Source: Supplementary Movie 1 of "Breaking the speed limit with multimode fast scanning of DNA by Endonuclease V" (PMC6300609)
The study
The authors use single-molecule fluorescence microscopy to follow purified DNA repair proteins on a 12-kbp piece of λ-DNA, held stretched between a coverglass and a bead in an optical trap. They compare human OGG1 with Thermotoga maritima endonuclease V (EndoV).

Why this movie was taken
It shows example trajectories from the main experiment. Three panels: hOGG1 (top), wt-EndoV (middle), wm-EndoV (bottom; wedge residues PYIP replaced by GGGG). Both EndoV forms carry D43A, which prevents DNA cutting. Bright spots are proteins labelled with ATTO 647N; the DNA is unlabelled during scanning, so it is not visible. There is no flow. The magenta circle appears to be the TrackMate tracking mark; the green box is not explained. Clips from different data sets are joined, so a jump or a blank panel may be editing. Exposure was 7.5 ms for EndoV and 23.5 ms for hOGG1. 'Fr' appears to count frames; the printed clock runs 0.0 to 19.4 s, but its relation to real time is not stated. Scale bar 1 µm.

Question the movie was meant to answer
How does each labelled protein move while it is bound to the DNA, and do the three proteins differ?

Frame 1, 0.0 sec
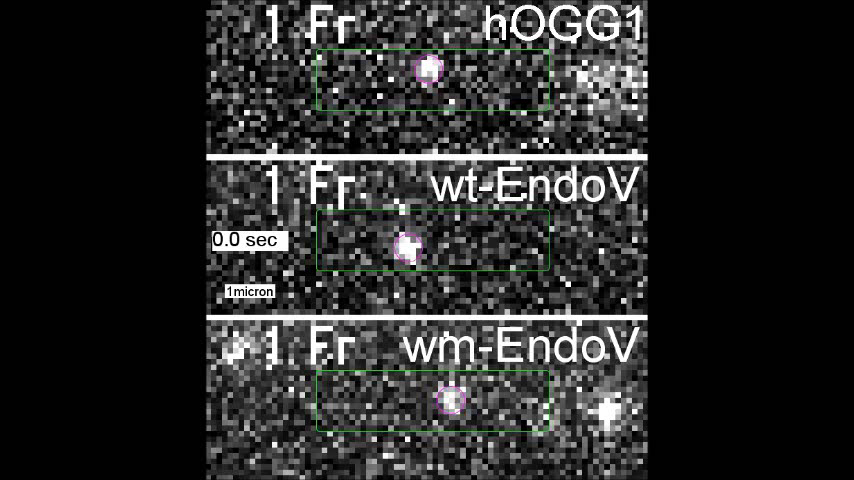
HOGG1 and EndoV are repair enzymes that must find rare damaged bases among a vast excess of normal ones. From other work, hOGG1 excises 8-oxoguanine, while EndoV recognises deaminated bases, chiefly inosine, and nicks the strand nearby. Neither needs ATP to search: thermal motion brings the protein to DNA, where it can slide, often following the helix, or hop before dissociating. EndoV's PYIP wedge is known to push into the duplex at a lesion; whether it also probes normal DNA during the search, slowing or pausing the protein, is probably what the glycine replacement tests. D43A blocks cutting, so EndoV can bind without breaking the stretched DNA.

At the start, one tracked molecule of each protein appears as a compact ATTO 647N spot. A freely diffusing protein would smear over roughly a micron even in 7.5 ms, so these proteins are probably held on the DNA, although a spot stuck to the glass would look the same. Additional signal lies outside the boxes near hOGG1 and wm-EndoV, and its source is uncertain. One frame cannot show whether any protein is sliding or paused; that requires displacement along the unseen DNA, which probably runs lengthwise through the boxes. Brightness differences say little about binding, partly because exposures differ.

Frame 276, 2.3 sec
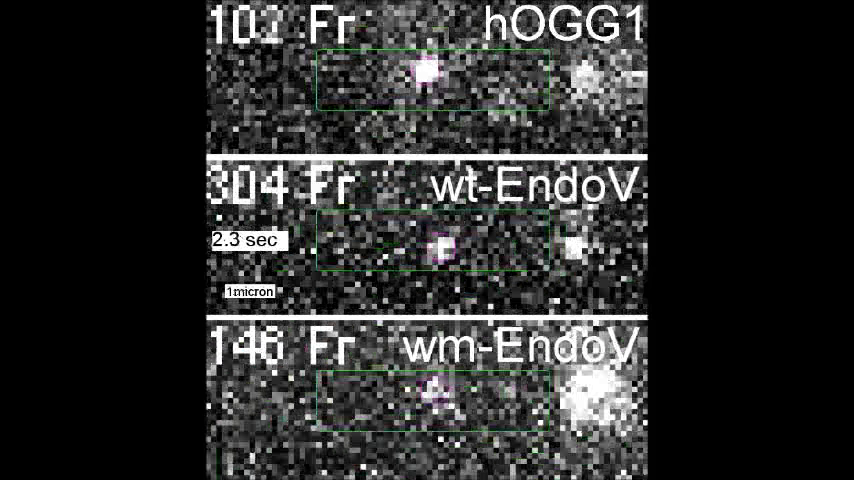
All three proteins travel along the DNA, and each alternates between mobile and slow or nearly immobile states. hOGG1 moves about 0.7 µm (roughly 2 kbp) and returns by 0.8 s, then stays within about 0.1 µm of one place through 2.3 s. wt-EndoV does the reverse: it holds one place until about 1.6 s, shifts about 0.7 µm, comes back to its starting region by 2.1 s, then moves out again by about 1 µm. Later or earlier movement argues against permanent sticking to glass, and it follows the box length, supporting the inferred DNA axis.

wm-EndoV runs about 1.2 µm one way in 0.36 s, then stays within roughly 0.35 µm for 0.6 s, so a slow stretch also occurs without the wedge. Its counter then restarts, so the later molecule, which also moves, belongs to another clip.

Reversal without flow fits thermal diffusion. Long stops probably reflect tighter contact or base interrogation, perhaps wedge insertion in wt-EndoV; lesions or DNA defects are alternatives. These few trajectories cannot establish the wedge's effect. The counters match the exposures, so the clock probably runs in real time.

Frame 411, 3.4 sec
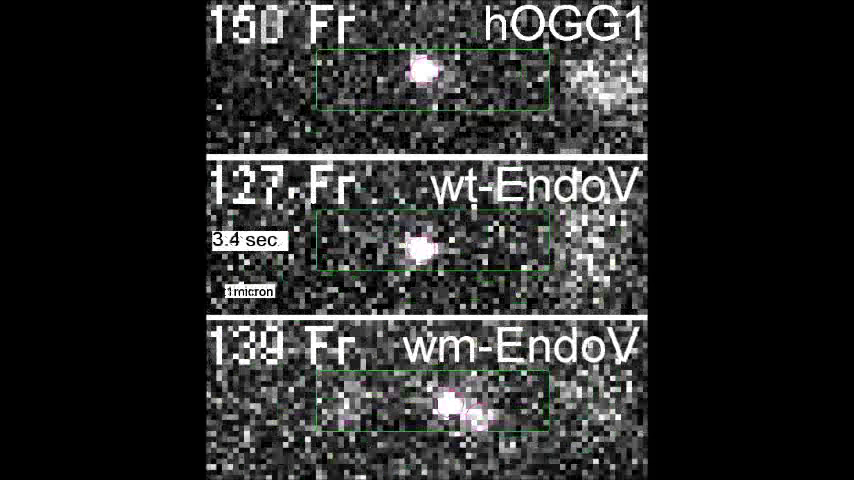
HOGG1 remains in its immobile state, staying within about 0.1 µm, so the stop that began by 0.8 s has now lasted roughly 2.6 s. Routine checking of a normal base should be far briefer, so I now favour a special site, perhaps oxidised guanine in the λ-DNA, or later sticking to glass; the movie cannot distinguish them.

Both EndoV counters restart, so these are new trajectories. wt-EndoV creeps only about 0.2 µm in its first 0.7 s, then jumps some 0.5 µm within about 33 ms at 3.1 s, rocks back part of the way, and settles near a new place by 3.3 s. This looks like a slow state, a short mobile episode and a second slow state. wm-EndoV ranges more widely: it shifts about 1.1 µm by 3.0 s, returns 0.7 µm within the next 0.2 s, then reverses again. Such reversals suit thermal sliding or hopping, and losing the wedge may leave fewer pauses, but two molecules cannot show that.

Second spots appear near wm-EndoV only briefly. One lies toward the far end of the segment at 3.3 s and is gone within 33 ms; by 3.4 s a dimmer one lies beside it, about 0.25 µm off its line of travel. Both are probably proteins passing near the DNA rather than sliding on it.

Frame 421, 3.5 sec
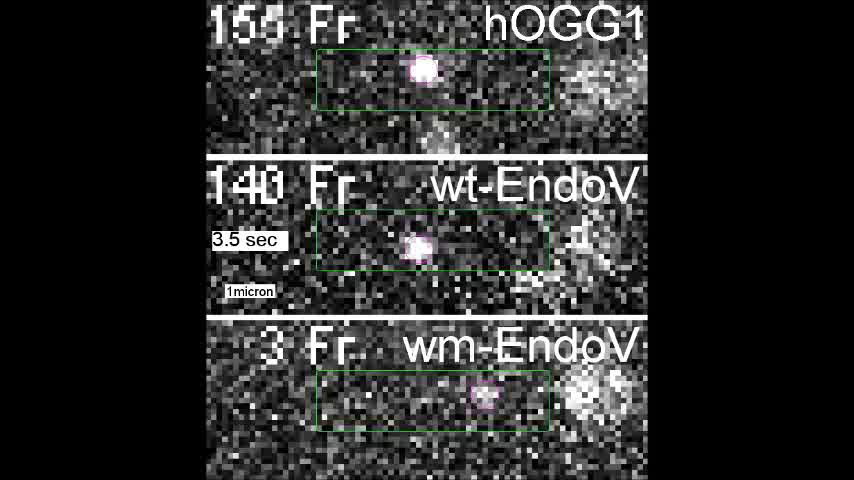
HOGG1 stays in its immobile state, now for about 2.7 s, while fainter, more diffuse spots appear near it and change place within a few exposures. These are probably free hOGG1 molecules colliding with the DNA or glass without being captured. wt-EndoV, which had just travelled about 0.7 µm, now shifts less than 0.1 µm in 13 exposures (0.1 s). It may have paused again, but this is too short to separate a true stop from a slow stretch of random sliding.

wm-EndoV moves roughly 0.2 µm along the DNA within four exposures (about 30 ms), so it is still mobile. The dimmer neighbour has gone by then, which supports a brief encounter over a second protein stably bound to the DNA, although bleaching is possible. The mutant's trajectory then ends at an editing break, so it shows neither dissociation nor bleaching; the fainter molecule at count 3 belongs to a new clip, and its dimness alone says nothing about how tightly it binds.

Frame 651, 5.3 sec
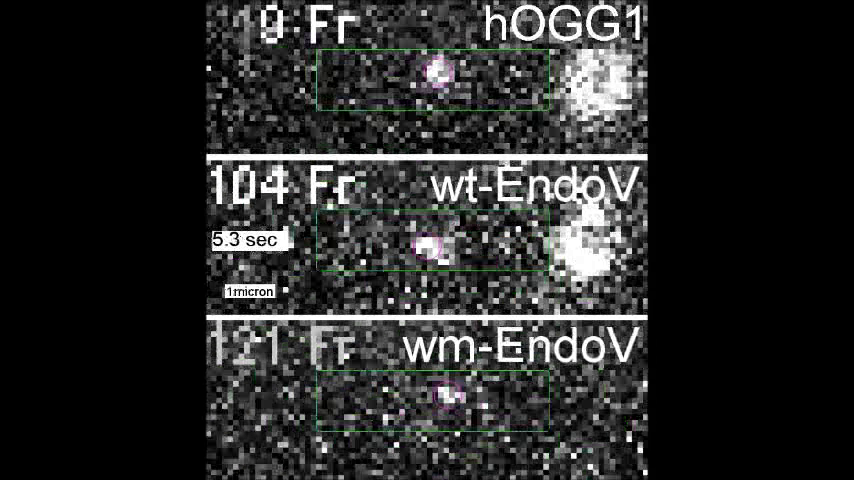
HOGG1 leaves its long-lived stop and searches again. At about 3.6 s it moves some 0.8 µm within 0.15 s, is back by 4.0 s, and then keeps reversing, including about 0.9 µm between 4.7 and 5.1 s. The stop was therefore reversible, which rules out the permanent sticking I suggested; release from a tight DNA contact fits better, though a lesion or transient glass contact remains possible. The hOGG1 at count 9 is a new trajectory.

wt-EndoV's suspected pause was real and long: it stays within about 0.1 µm until 4.2 s, roughly 0.9 s in all, then shifts 0.5 µm. Its successor moves about 0.5 µm out, returns, and stays close to one place from 5.0 to 5.3 s.

wm-EndoV covers about 1.3 µm (roughly 4 kbp) one way in 0.6 s, but in two bursts: some 0.6 µm at first, then about 0.7 µm within 33 ms, with 0.45 s near one place between them. After an edit, another mutant first moves about 0.9 µm, then stays within about 0.2 µm for 0.5 s across closely spaced views, then moves 0.9 µm again. Loss of the wedge therefore does not abolish brief stops.

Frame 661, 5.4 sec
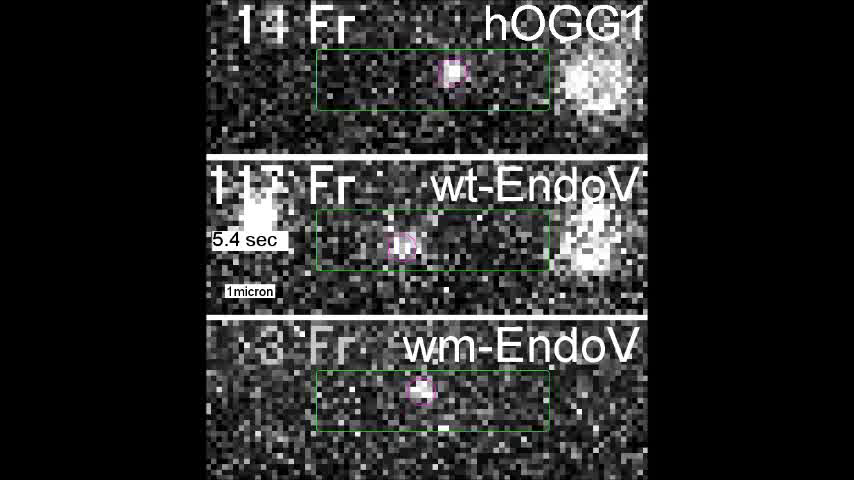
Wt-EndoV is in its mobile state, but moves unevenly along the DNA. It shifts about 0.5 µm (roughly 1.5 kbp) in 13 exposures, near 0.1 s; two-thirds of that comes in the last four (30 ms), after four with almost no net change. Unbiased thermal diffusion gives such irregular steps, so no wedge-induced stop is needed here. hOGG1 moves about 0.3 µm in five exposures (0.12 s), still mobile.

A much brighter object appears in the wt-EndoV field beyond the DNA segment being watched. If it is one object, it moves about 1.3 µm in four exposures, mostly across the DNA axis, so it is not sliding on this DNA; it is probably an aggregate or particle drifting through solution.

wm-EndoV shows little net shift and grows fainter before its clip ends. Bleaching, blinking or release from the DNA could each dim it, and the edit hides which. The mutant at count 3 is a new trajectory.

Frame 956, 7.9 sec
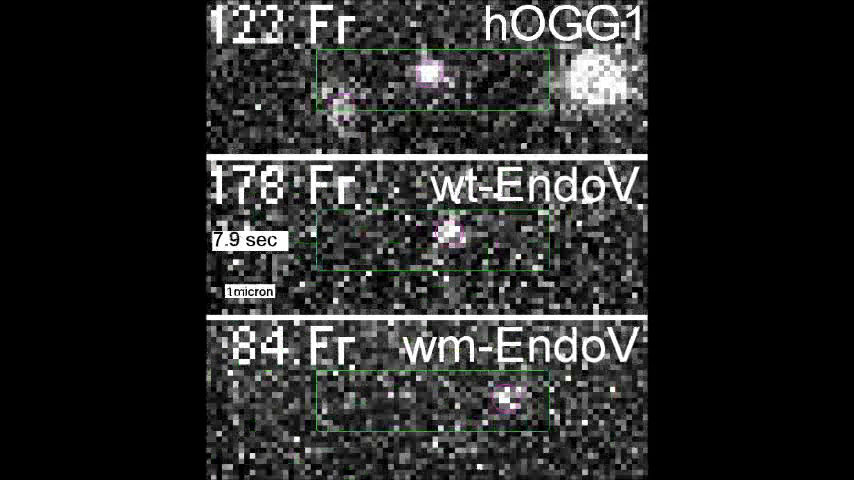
HOGG1 keeps searching for the full 2.5 s but stays on a short stretch of DNA. It ranges over about 0.85 µm (roughly 2.5 kbp), mostly in small reversing shifts, and around 6.0-6.5 s it stays within 0.2 µm. This is slower than the 0.9 µm in 0.4 s of an earlier hOGG1, so it probably mixes sliding with short pauses, though chance could suffice. The new spot near it lies about 0.7 µm off its line of travel, so it is probably not on this DNA.

wt-EndoV slips about 0.4 µm aside and back by 5.8 s, then stays within 0.2 µm for some 0.6 s. Its successor runs about 1.3 µm in 0.3 s, stays within roughly 0.4 µm for half a second, then covers another 1 µm in about 0.1 s and returns. The wedge therefore does not prevent fast diffusion; any wedge-dependent stop must be intermittent.

The first wm-EndoV shifts about 0.4 µm, then dims. The next goes back and forth over about 0.7 µm for 0.9 s, ending close to where it was, so little net shift there is not a stop. The third moves about 0.4 µm and then drifts only some 0.35 µm in the last 0.4 s, a better candidate for slow scanning without the wedge.

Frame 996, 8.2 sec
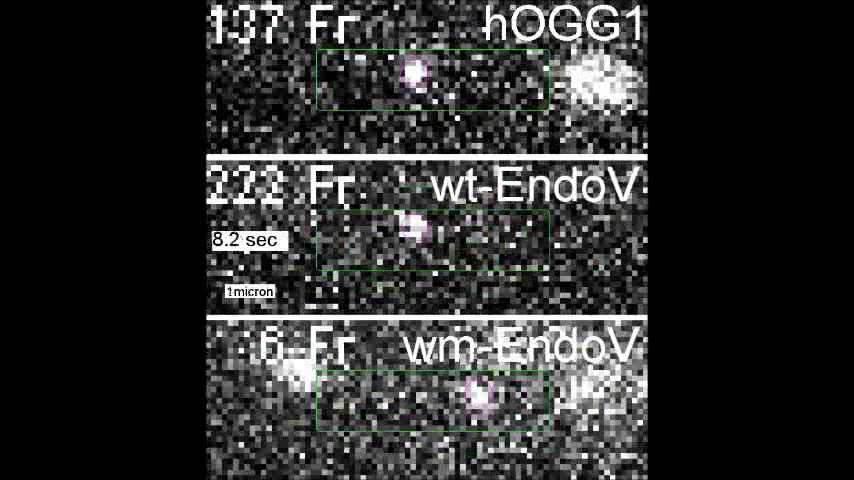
Wm-EndoV stays near one place without its wedge: views over 31 exposures (about 0.23 s) lie within 0.25 µm, continuing a stretch in which it has drifted only about 0.35 µm in some 0.7 s. An intact PYIP wedge is therefore probably not required for every slow stretch. The DNA or glass could still hold the protein. This clip then ends, leaving its release time unknown, and count 6 is another molecule.

wt-EndoV does the opposite, covering about 0.6 µm (nearly 2 kbp) in five exposures (38 ms), then reversing repeatedly by 0.1-0.4 µm. Its speed therefore varies, but not as a clean run-then-stop. hOGG1 shifts roughly 0.3 µm within two exposures (47 ms), then stays within about 0.15 µm for 0.3 s, a possible short pause like those suspected earlier.

The off-axis hOGG1 spot is gone within those two exposures, fitting a brief encounter, though bleaching is possible. The large, round bright patch beyond the hOGG1 segment stays put; at 1.5-2 µm across it is probably the trapped bead that holds the DNA end, with labelled protein on it.

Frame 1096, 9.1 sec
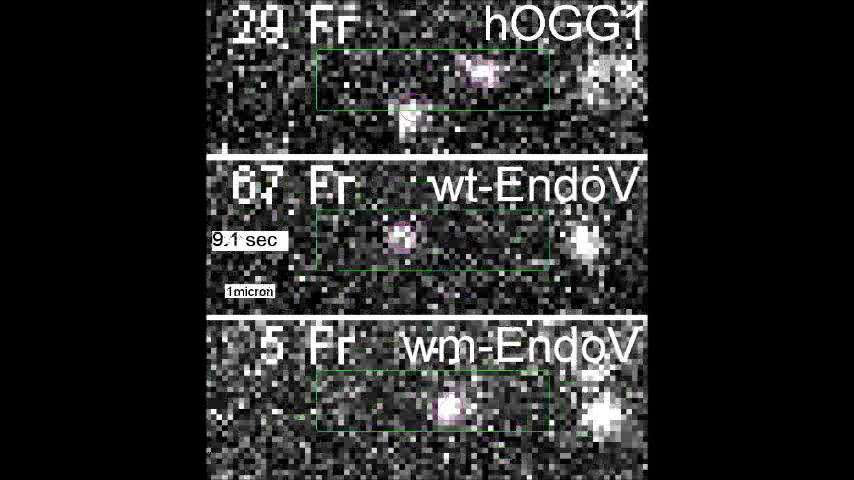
All three proteins are mostly in their mobile state and keep reversing, as thermally driven one-dimensional diffusion predicts. The first hOGG1 clip ends; in the next, the enzyme shifts about 0.6 µm in six exposures (0.14 s), returns by roughly 0.15 and 0.25 µm, then moves 0.4 µm out again. A second hOGG1 spot about 0.9 µm off this line stays within 0.1 µm for some 0.6 s, so it is probably stuck to the glass. It is a useful control, because its stillness shows that the tracked motion is not stage drift.

wm-EndoV barely shifts, then covers about 1.1 µm (roughly 3 kbp) in 0.14 s; it later shows little net change before moving 0.9 µm. wt-EndoV, across two molecules, takes steps up to 0.8 µm over similar times. The EndoV forms thus seem to diffuse faster than hOGG1, perhaps through more hopping or looser contact, but these few steps cannot rank them or isolate the wedge's effect.

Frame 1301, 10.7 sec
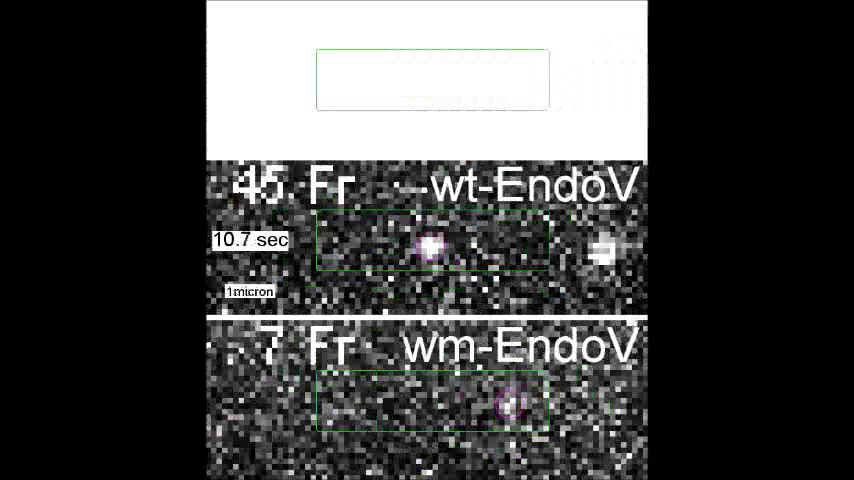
Wt-EndoV is the most mobile protein here. One molecule moves about 1.3 µm (roughly 4 kbp) out in 0.33 s, 0.8 µm back in 0.1 s, then 1.2 µm out again in 0.3 s, before staying within about 0.2 µm for half a second while dimmer. At count 216 it has stayed bound for at least 1.6 s, so an intact wedge is compatible with a long, wide search during a single encounter. Its successor covers 0.7 µm.

hOGG1 stays within about 0.1 µm for 0.6 s, then resumes with reversing shifts of 0.5, 0.3 and 0.2 µm, another reversible pause or slow stretch. The off-line hOGG1 stays fixed throughout, strengthening the case that it is stuck to the glass. The blank panel is probably an edit, not dissociation.

wm-EndoV is less mobile: one molecule shifts at most 0.4 µm, and the next stays within about 0.25 µm for 0.5 s, then shifts about 0.4 µm. This weakens my suggestion that both EndoV forms outpace hOGG1, and it shows how much molecules of one protein vary.

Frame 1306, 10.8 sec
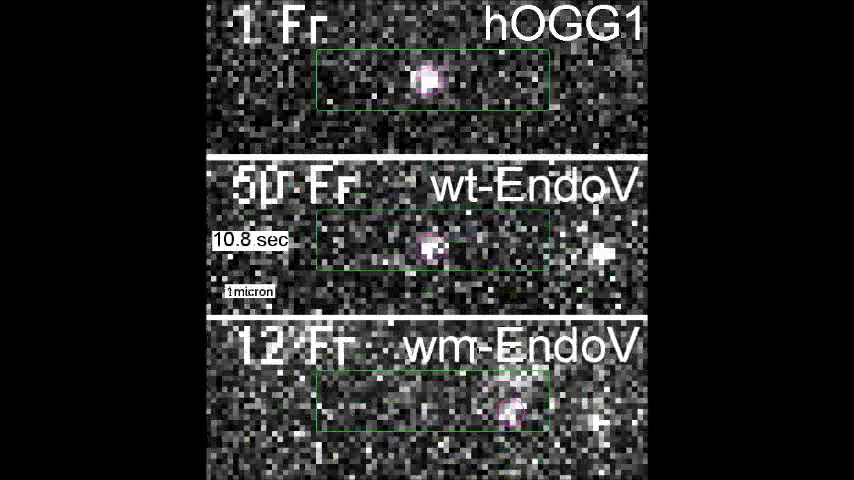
Wt-EndoV and wm-EndoV show almost no net travel along the DNA over five exposures (38 ms), which is too short to tell a pause from a slow stretch of random diffusion. The shift of wt-EndoV is within localisation error, and the compact signal beyond its DNA segment also stays fixed, so that is probably protein stuck to the glass or held at a DNA anchor.

wm-EndoV shifts by only about 0.15 µm, mostly across the DNA axis. Sliding cannot produce that; localisation noise, DNA wobble or overlapping signal probably does. A hazy patch has appeared about 0.6 µm to one side of it, with a fainter one beyond the segment. These are probably unbound mutant molecules blurred by rapid diffusion, or out of focus, and nothing shows that either has been captured by the DNA.

hOGG1 returns at count 1, a new trajectory, confirming that the blank panel was an edit; one view says nothing about its mobility.

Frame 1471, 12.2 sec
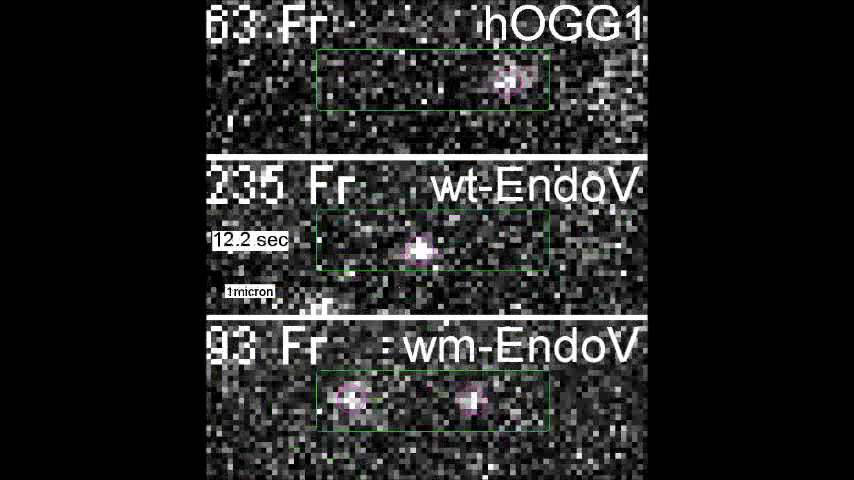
HOGG1 searches back and forth for more than a second, then makes its longest shift so far. By 11.1 s it has moved about 0.85 µm out, then returns 1.0 µm in about three exposures (70-100 ms), and through count 51 it reverses within a shorter stretch. Over the next 12 exposures (0.28 s) it travels about 1.4 µm, roughly 4 kbp. The human enzyme can therefore match the EndoV runs, which weakens my earlier ranking further. Random diffusion, perhaps with a hop, could produce this.

wt-EndoV first stops: it stays within about 0.1 µm for nearly 0.5 s, then resumes, moves about 1.2 µm out with reversals, and returns near the place of the stop. It has been bound for at least 1.7 s. The signal beyond its segment fades by 11.2 s, so it was bleachable or only transiently held.

The first wm-EndoV ranges over more than 1.2 µm with reversals before its clip ends. Its successor barely shifts for 0.2 s, then drifts about 0.75 µm one way in 0.4 s. A second spot appears on its line about 2.5 µm away only in the last view of the clip, so a passing protein, a new capture and dye recovery cannot be told apart.

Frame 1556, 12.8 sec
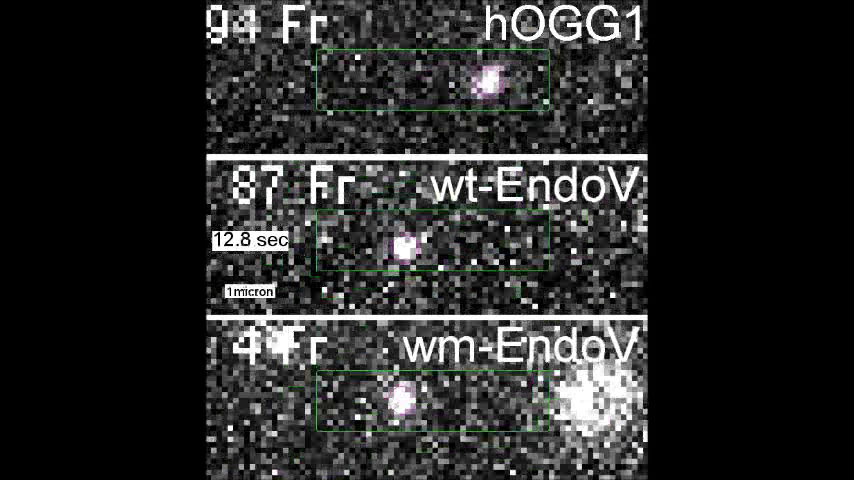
The mutant without its wedge makes the fastest excursion of this interval: the new wm-EndoV shifts about 1.3 µm (roughly 4 kbp) in 13 exposures (0.1 s), then works its way back close to where it began over 0.37 s. Such speed is probably too high for sliding that follows the helix alone, so hopping may contribute, although one step could be a lucky draw from diffusion. The mutant looks dimmer and smeared at count 72, beside other faint signal, so its last position is less secure.

The new wt-EndoV stays within about 0.25 µm for 0.23 s, then travels some 1.1 µm one way in about 0.17 s and stops: from 12.65 s it stays within 0.1 µm. The change from run to stop is abrupt, as entry into a tight contact would be. hOGG1 shifts back about 0.65 µm in four exposures (0.09 s), then makes only small reversals within about 0.35 µm through count 94, a slow stretch rather than a full stop.

The two-spot mutant clip has ended. The large bright patch beyond the newest mutant's segment belongs to another clip and is probably the trapped bead, not new recruitment.

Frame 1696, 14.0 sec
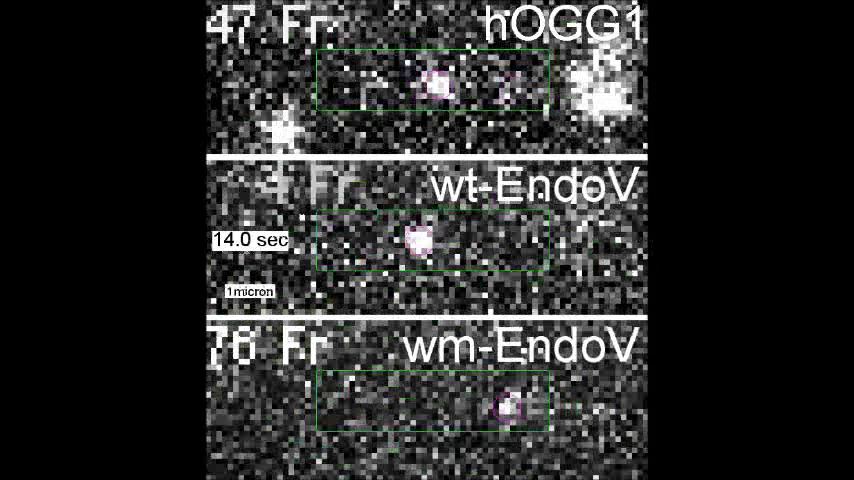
The wt-EndoV molecule that had just finished a long run stays almost immobile, within about 0.1 µm, until 13.5 s, making the stop about 0.85 s long. It then moves again: it wanders out by up to about 0.7 µm with reversals in 0.2 s and returns close to the place of the stop. The slow state is therefore reversible, probably through tighter contact or wedge probing, and the enzyme does not need to leave the DNA to end it.

wm-EndoV moves about 0.3 µm and is undetected at count 53, but it is bright again at count 57 within about 0.25 µm of its last position. A dye blink on a bound protein fits best, so lost signal alone does not prove dissociation. It is faint at count 79, where the clip ends. The next mutant drifts about 0.8 µm one way in 0.5 s, while a hazy neighbour appears beside it and is gone by the next view, probably unbound protein passing.

A new hOGG1 ranges over about 1 µm. It shifts 0.9 µm between two consecutive exposures (about 24 ms) and looks brighter afterward, so this is either a very fast excursion or one molecule replacing another. A fixed off-line spot in the same clip shows this is not stage drift.

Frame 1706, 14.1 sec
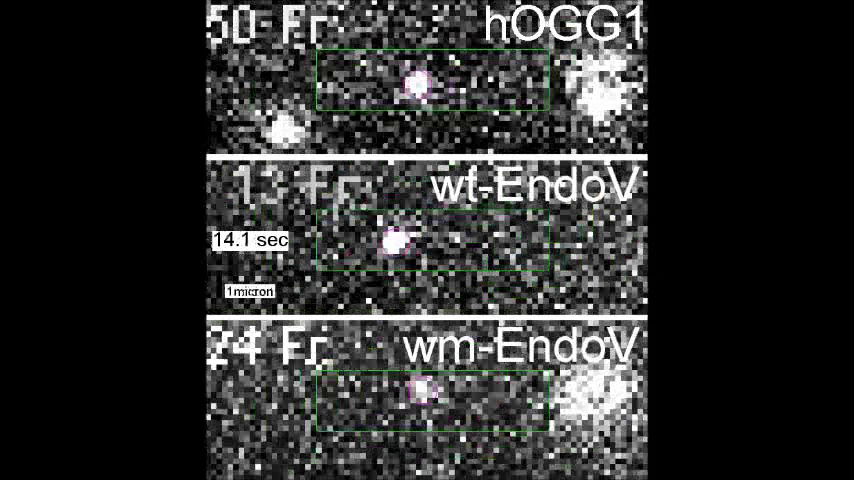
HOGG1 and wt-EndoV are both in their mobile state. hOGG1 moves about 0.4 µm (roughly 1.2 kbp) one way in three exposures (70 ms) while the off-line spot, probably protein stuck to the glass, stays put. This wt-EndoV is a new trajectory: it covers about 0.5 µm in nine exposures (68 ms), three-quarters of that in the first five. It resembles hOGG1 over this short window, and the late slowing over four exposures is too brief to call a pause. Unbiased thermal diffusion explains both runs.

The drifting wm-EndoV clip ends in a blank panel, an edit that hides whether the protein released or bleached. The mutant at count 24 is a different trajectory, and one view cannot show its mobility. Too little time passed for its counter to have started at 1, so the counter need not begin at binding.

